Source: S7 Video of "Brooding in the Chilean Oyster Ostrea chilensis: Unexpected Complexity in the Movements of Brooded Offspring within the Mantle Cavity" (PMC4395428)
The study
Females of this oyster keep their offspring free in the mantle cavity for about eight weeks. The authors insert an endoscope (2.5 mm tip) through a hole cut in the shell of live females and film the gills, food grooves and labial palps, to study how food and offspring are handled at different developmental stages.

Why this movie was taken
It is a view of early-stage offspring (embryos without shells or very early shelled, no swimming velum, mean size about 275 µm) at the gill lamella, whose surface is folded into plicae with filaments; a companion movie shows the later veliger stage. The female is in seawater with Isochrysis microalgae at 17-18 °C. The light is white xenon light; there is no fluorescent marker. Single round endoscope field on black; printed text includes a title and, in the last frame, Anterior (lower left) and Posterior (upper right). No scale bar or clock; many frames are duplicates.

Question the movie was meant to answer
Do the embryos move relative to the gill lamella, and if so, where on its surface, in what direction and in what arrangement?

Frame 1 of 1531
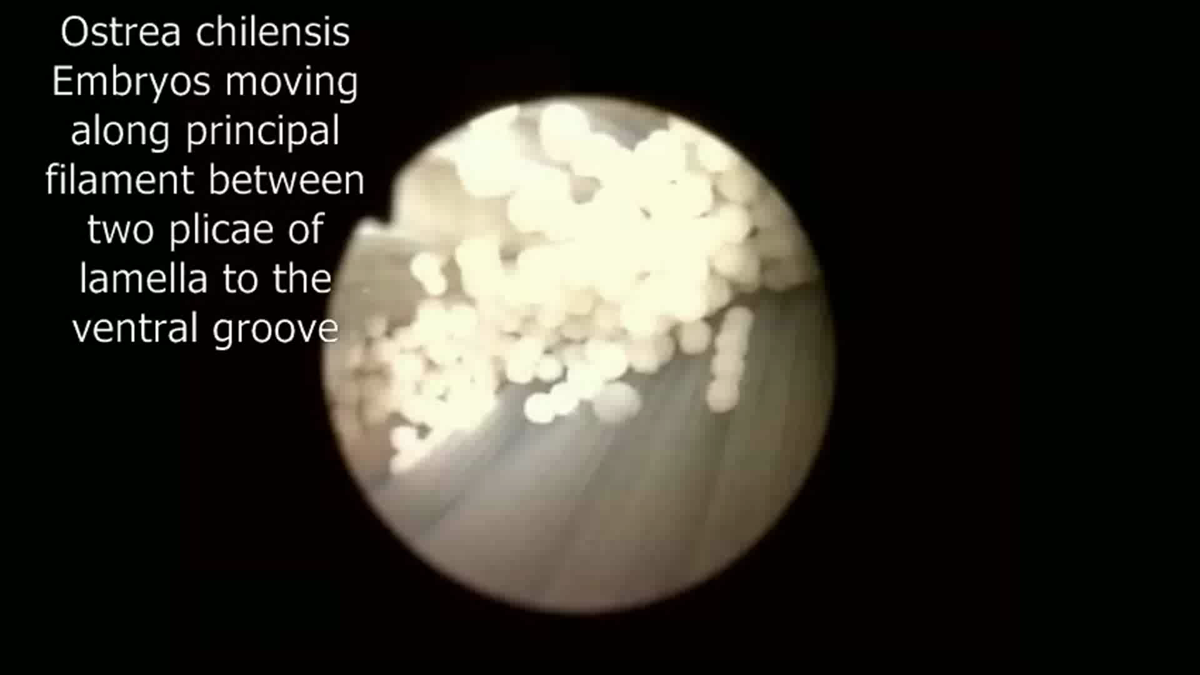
A brooding oyster is holding its offspring against the same gill it uses to pump water and collect algae. The lamella is folded into plicae, with a principal filament at the bottom of each trough. In bivalve gills generally, lateral cilia drive water between filaments while frontal cilia carry captured particles along them, here potentially toward the ventral groove at the lamella's free edge and on to the labial palps. These embryos have no swimming velum, so sustained directional travel would probably have to be powered by the mother's cilia and currents. The movie tests whether a food-transport surface also conveys embryos about 275 µm across, and by which route.

At the start, the female has a dense clutch lying over part of the lamella, the pale, opaque embryos probably packed with yolk and so bright that many boundaries merge. Beyond the clutch the plicae lie bare, their troughs visible as darker parallel lines. About four embryos already sit in single file, nearly touching and aligned with the folds, and a few others project from the edge of the mass. That file suggests a trough is guiding them, but one frame cannot show motion or direction; the ventral destination comes from the title.

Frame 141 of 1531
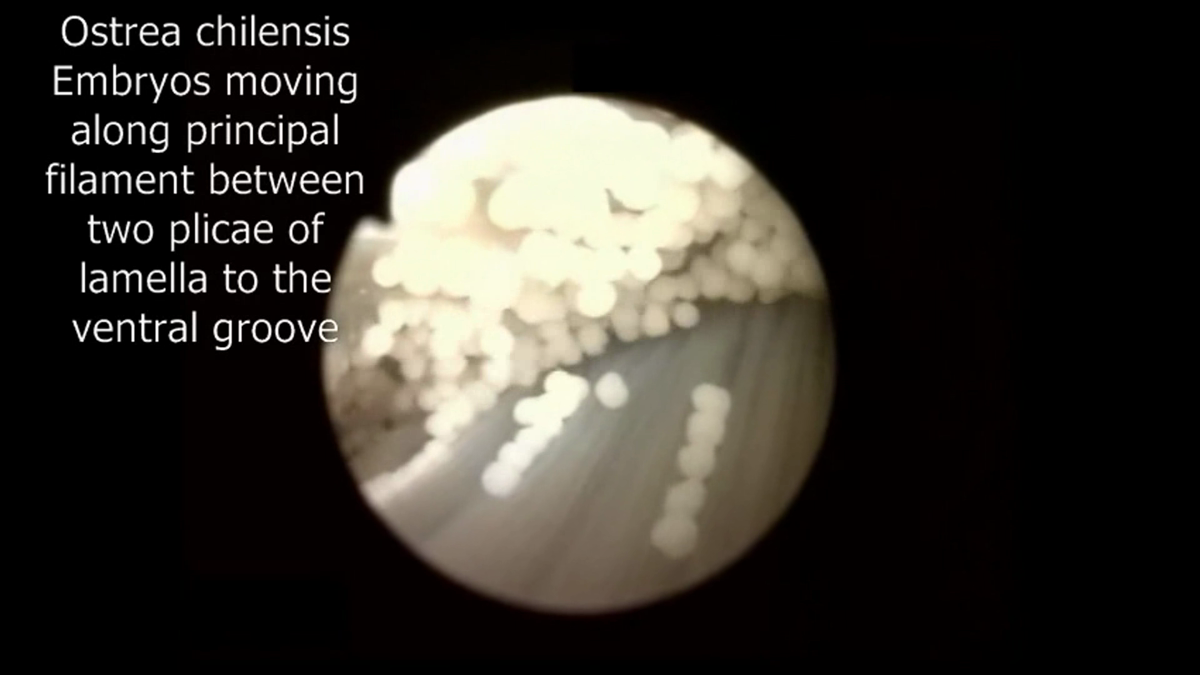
The embryos are travelling across the gill in single file, and the mother's lamella is setting their paths. The four embryos already in a trough slide ventrally together by about three embryo diameters, while the plicae stay nearly in place, so this is real motion relative to the gill rather than endoscope drift. The row also lengthens, chiefly by recruitment: a large, blurred embryo crosses the folds from the posterior side within a few frames, docks at the row's leading end and then travels with it. Its size and blur suggest it was suspended above the plicae, so a file can gain embryos from the water as well as from the clutch.

A loose cluster at the clutch edge has meanwhile drawn out into a second row, roughly following a neighbouring fold, with one embryo separate beside it. Without a velum, the embryos are probably carried by cilia on the principal filament, with the plical walls keeping them in line. Water flow or settling could contribute, but separate rows aligned with the folds favour guided transport. The main mass rearranges yet remains large, shedding only embryos at its margin. Arrival at the ventral groove is not yet visible.

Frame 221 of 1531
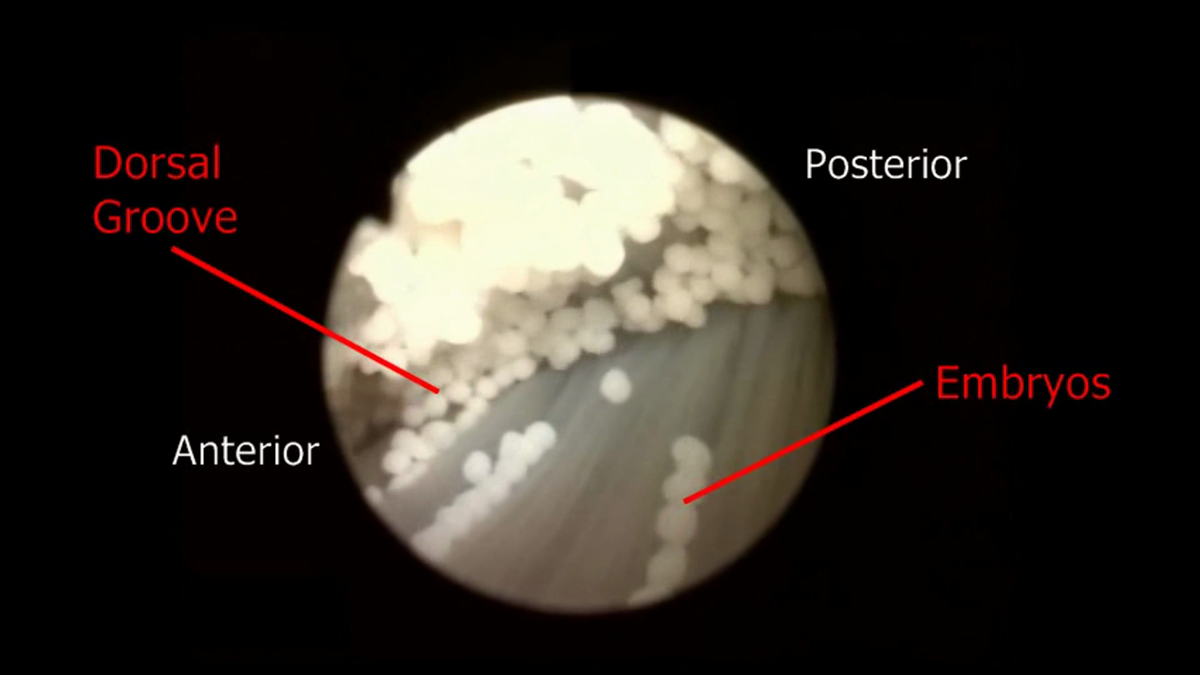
The lamella is carrying embryos away from its dorsal side in discrete trains, and transport depends on exactly where each embryo sits. Both files advance about two embryo diameters along their folds, and the front of the more posterior one leaves the view. A lone embryo between them barely moves, which argues against endoscope drift and against a uniform flow or settling. It probably rests on a plical crest, or is stuck, out of reach of the cilia driving the troughs. An embryo riding beside the anterior file still travels, perhaps dragged by its neighbours.

The labels place the clutch margin at the dorsal groove, which refines my earlier description of a mass simply lying over the lamella. There the embryos shift anteriorly, across the direction of the files, consistent with a tract running toward the palps, though the bulk of the mass drifts that way too. No new embryos visibly join either file, so entry seems intermittent.

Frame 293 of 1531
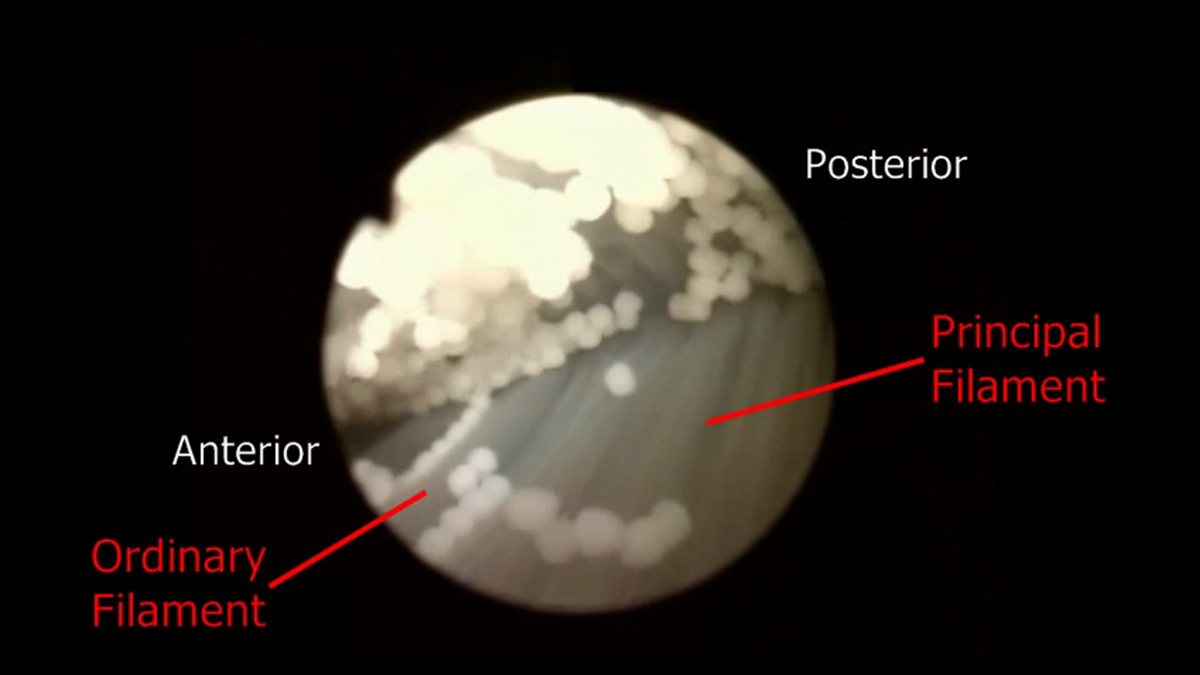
The lamella loses hold of embryos at the far end of a file. As the posterior file nears the ventral limit of the view, its embryos peel off one after another, leading ones first. Each swings anteriorly across the folds and back dorsally by one to two diameters, looking about a quarter larger than when it was in line. They have therefore probably lifted off the gill toward the endoscope, into the mantle-cavity water, where trough cilia no longer grip them. By the end they form a loose transverse chain reaching the other file. A ventral groove running toward the palps could also turn embryos anteriorly, but it would not send them back dorsally, and the groove is not visible here.

At the dorsal groove, embryos thin from a crowd to a double and then single row as they stream anteriorly, opening a gap behind them. This strengthens the case for a dorsal tract. A third, narrow file lengthens from the groove down an anterior fold, probably sunk between plical walls of ordinary filaments. The posterior file had followed the trough near the labelled principal filament, while the lone embryo remains nearly stationary, so transport is still local.

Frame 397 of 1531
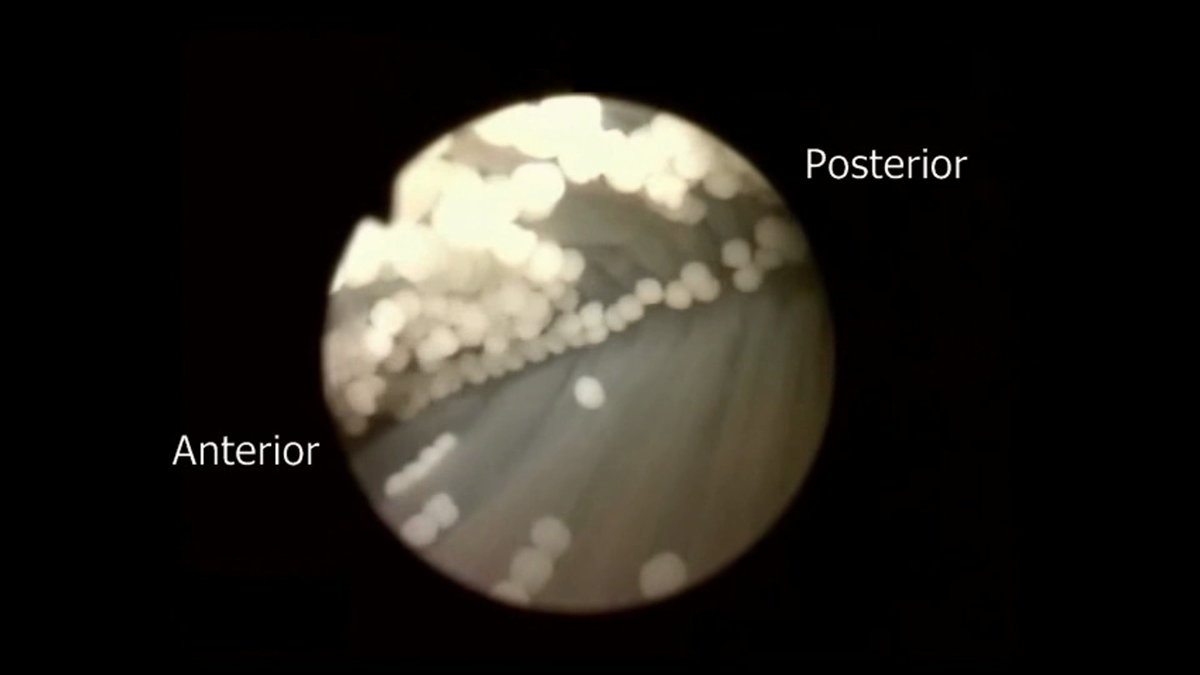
The female's dorsal groove is now working as a conveyor toward her mouth end. Embryos from the loose posterior cluster close the earlier gap within the first part of the interval, then keep moving anteriorly, and the cluster drains into an almost continuous single file. The groove margin probably keeps them in line, with maternal cilia supplying the force, although the crowd beside them also shifts. Groove embryos travel about four times as fast as the ventral file did earlier.

On the lamella, recruitment from the brood has paused. The file near the labelled ordinary filament has pulled clear of the groove and moves ventrally with no embryos joining behind it, and only a pair of the neighbouring file remains in view. The transverse chain breaks up; three of its embryos form a short row along the folds and continue ventrally, as does one travelling alone. Embryos that had lifted off can therefore settle again and resume fold-aligned travel, a step that another movie of this study labels as re-attachment to the lamella.

The lone embryo shifts about one diameter, so it is slow rather than stuck.

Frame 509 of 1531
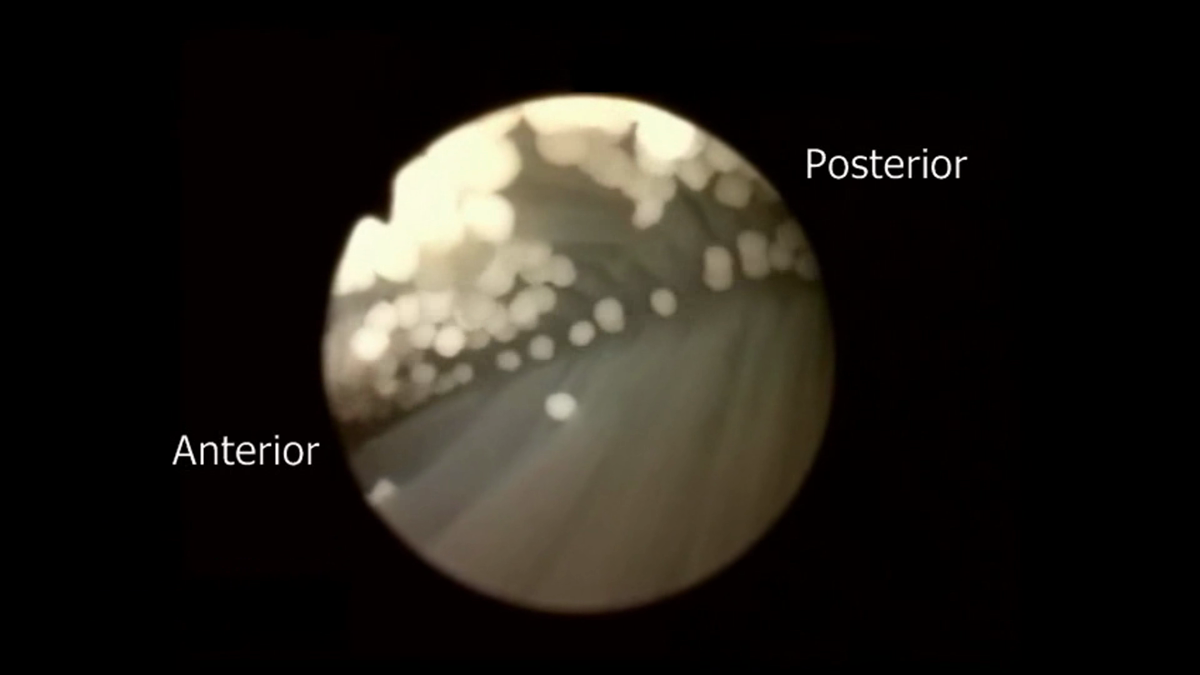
The dorsal groove carries embryos anteriorly even when they no longer touch. Its nearly continuous file thins to singles and pairs, yet these travel at a common, steady pace, roughly 15 embryo diameters over the interval, and largely keep their gaps. Pushing by neighbours therefore cannot be the main drive; each embryo is probably carried by the groove's cilia or the current they generate. They pass a crowd whose posterior edge hardly shifts, which weakens my earlier concern that the whole mass was drifting with them. The wider spacing, without slowing, suggests that fewer embryos are being supplied from the posterior side.

The lamella meanwhile clears: the ventral embryos leave view and only the tail of the ordinary-filament file remains. None visibly peel off the groove to replace them, so transfer onto the plicae is still paused. The lone embryo creeps about one diameter, mostly anteriorly, showing how weakly it is coupled to either fast route.

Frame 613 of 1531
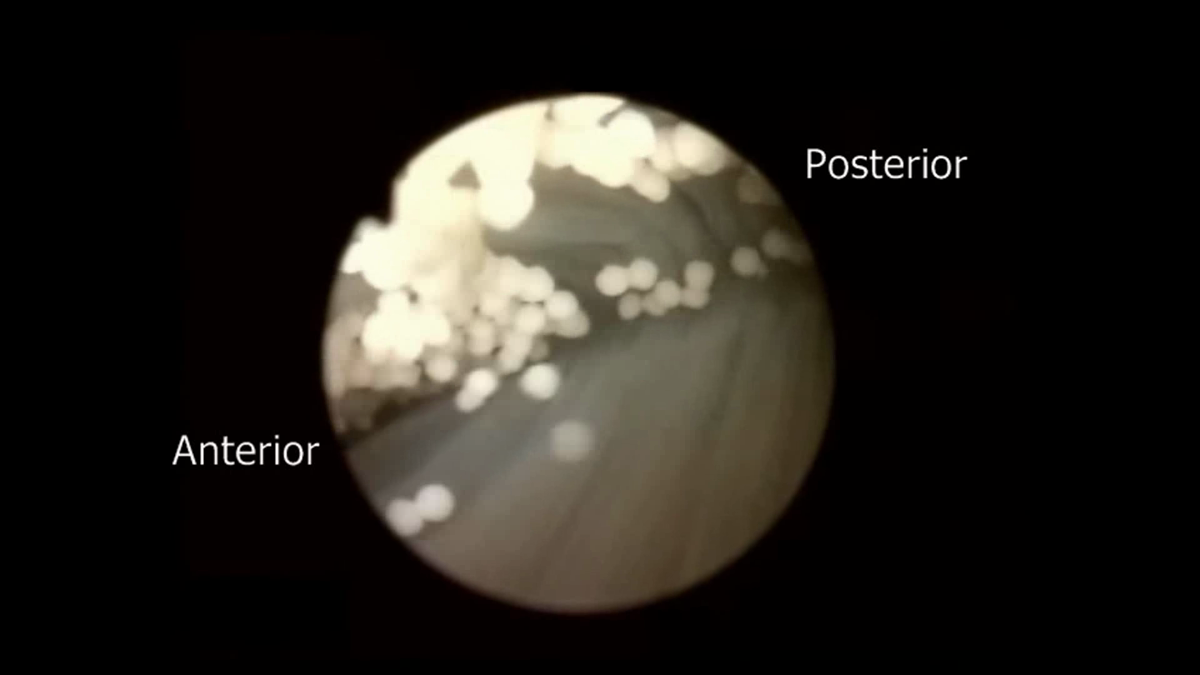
The dorsal groove keeps up its anterior transport at an unchanged pace while its load changes from spaced singles to clumps. Pairs and a cluster of about four travel forward roughly as units and merge with the rear of the anterior crowd, and another group of about seven follows. Delivery from the posterior side is therefore patchy, probably because the brood mass releases embryos in clusters. The crowd now reaches nearer the lamella edge and obscures the separate file, so embryos may be arriving faster than they leave.

The lamella is repopulated from the water. Early on, several motion-blurred embryos shoot in from the posterior side and cross many folds anteriorly within a few frames, far faster than the groove traffic. Most pass out of view, but two stop beside the long-resident lone embryo, making a row of three across neighbouring folds that then barely moves. A brief pulse of mantle-cavity water, perhaps from a shell or gill movement, explains this better than cilia. Later, large blurred embryos drift the other way, posteriorly and dorsally, and one creeps posteriorly just beside the groove. At the end the loose embryos lurch posteriorly and then anteriorly, and the row of three is dislodged. No guided ventral file re-forms.

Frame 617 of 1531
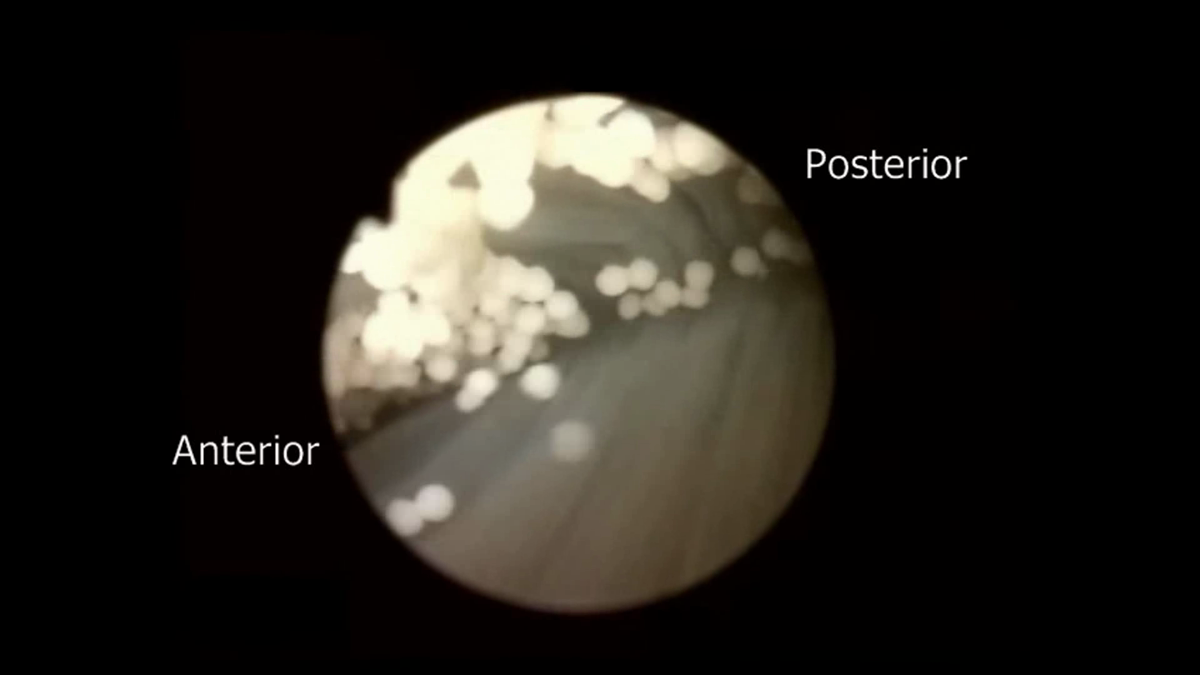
The brood shows no resolvable movement over these four frames. The group of about seven embryos in the dorsal groove keeps its place and arrangement, the anterior crowd is unchanged, and the blurred embryos over the lamella have not shifted either.

This should not be read as the mother's cilia stopping. Embryos in the groove, in the crowd and probably in open water were moving at different speeds, so a simultaneous halt of all of them is unlikely. The interval is very short and the recording contains repeated frames, which explains the stillness better. It therefore adds nothing for or against anterior transport along the groove, and leaves open how the embryos on the lamella got there.

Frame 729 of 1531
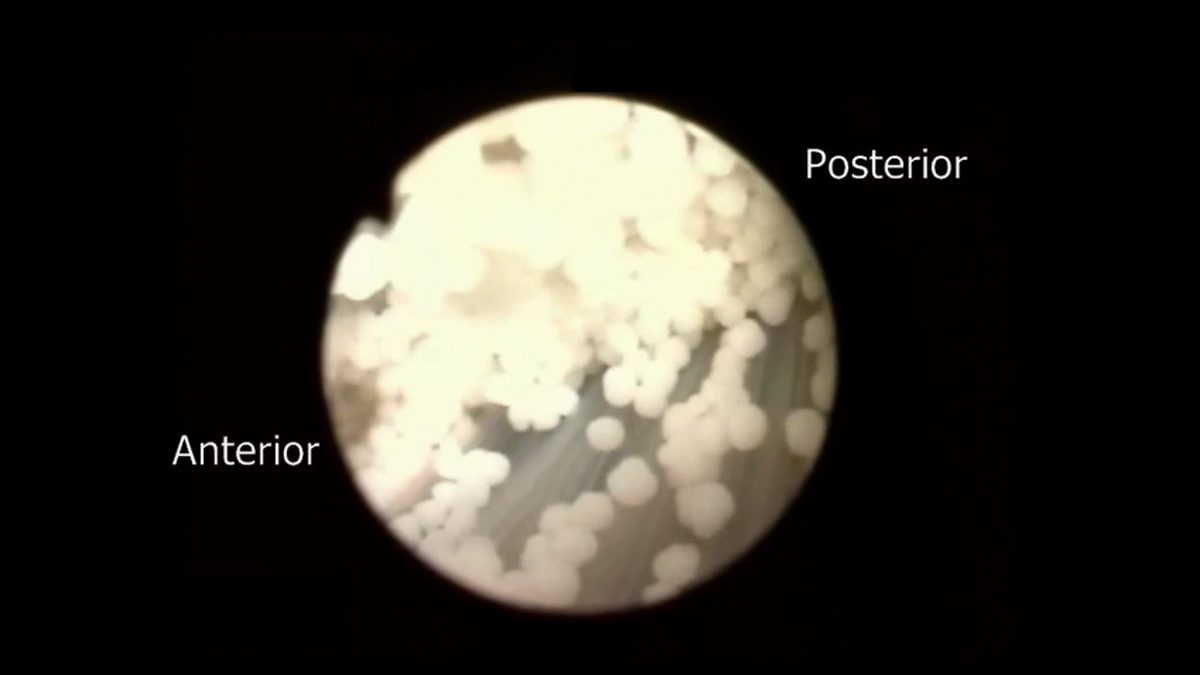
The female is again shedding embryos from the margin of a dense brood onto her lamella, where they move ventrally along the folds. This brood was not assembled here: it replaces the sparse scene within a few frames, then changes only slowly, so the view was probably cut or repositioned. The load before and after cannot be compared directly.

Within this view, a small cluster slides ventrally by about one embryo diameter, while an embryo behind it separates from the margin and follows more slowly. On the posterior side, a single file thickens as a clump descends onto its rear, then becomes irregular and gapped. Ventral recruitment is therefore visible again, though slower than the groove traffic seen earlier. Clumps spanning several plicae probably make poorer contact with trough cilia and can jam a file.

More bare lamella appears as the anterior raft breaks up and shifts away. The mass hides the dorsal groove, so its anterior conveyor cannot be tested here.

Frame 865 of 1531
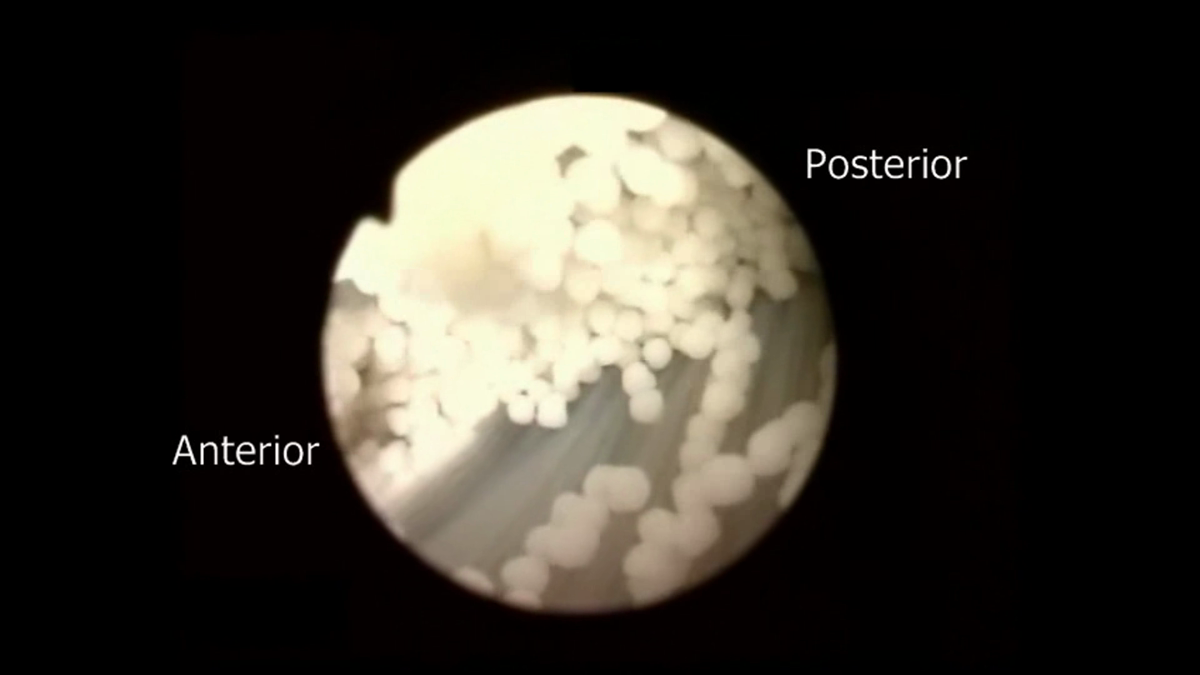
The lamella is turning an irregular crowd back into an orderly train. On the posterior side, the file's rear first creeps ventrally by less than one embryo diameter, leaving a gap. Brood-margin embryos then close in behind it, and by the end a nearly continuous single file runs from the brood to a wider clump farther ventrally. The clump I suggested could jam the file therefore did not block it lastingly: a trough probably admits embryos one abreast, while the clump rides over several plicae. Other embryos arrive from the posterior side and meet the file obliquely, so not all its load comes from directly behind.

Capture remains uneven. One embryo just off the margin stays put for most of the interval while others gather behind it, and a small cluster nearby hardly advances. Two formerly separate embryos instead join a ventral chain lying roughly along the folds. The anterior raft clears, baring plicae. Slow movement in contact leaves pushing by neighbours possible alongside maternal cilia.

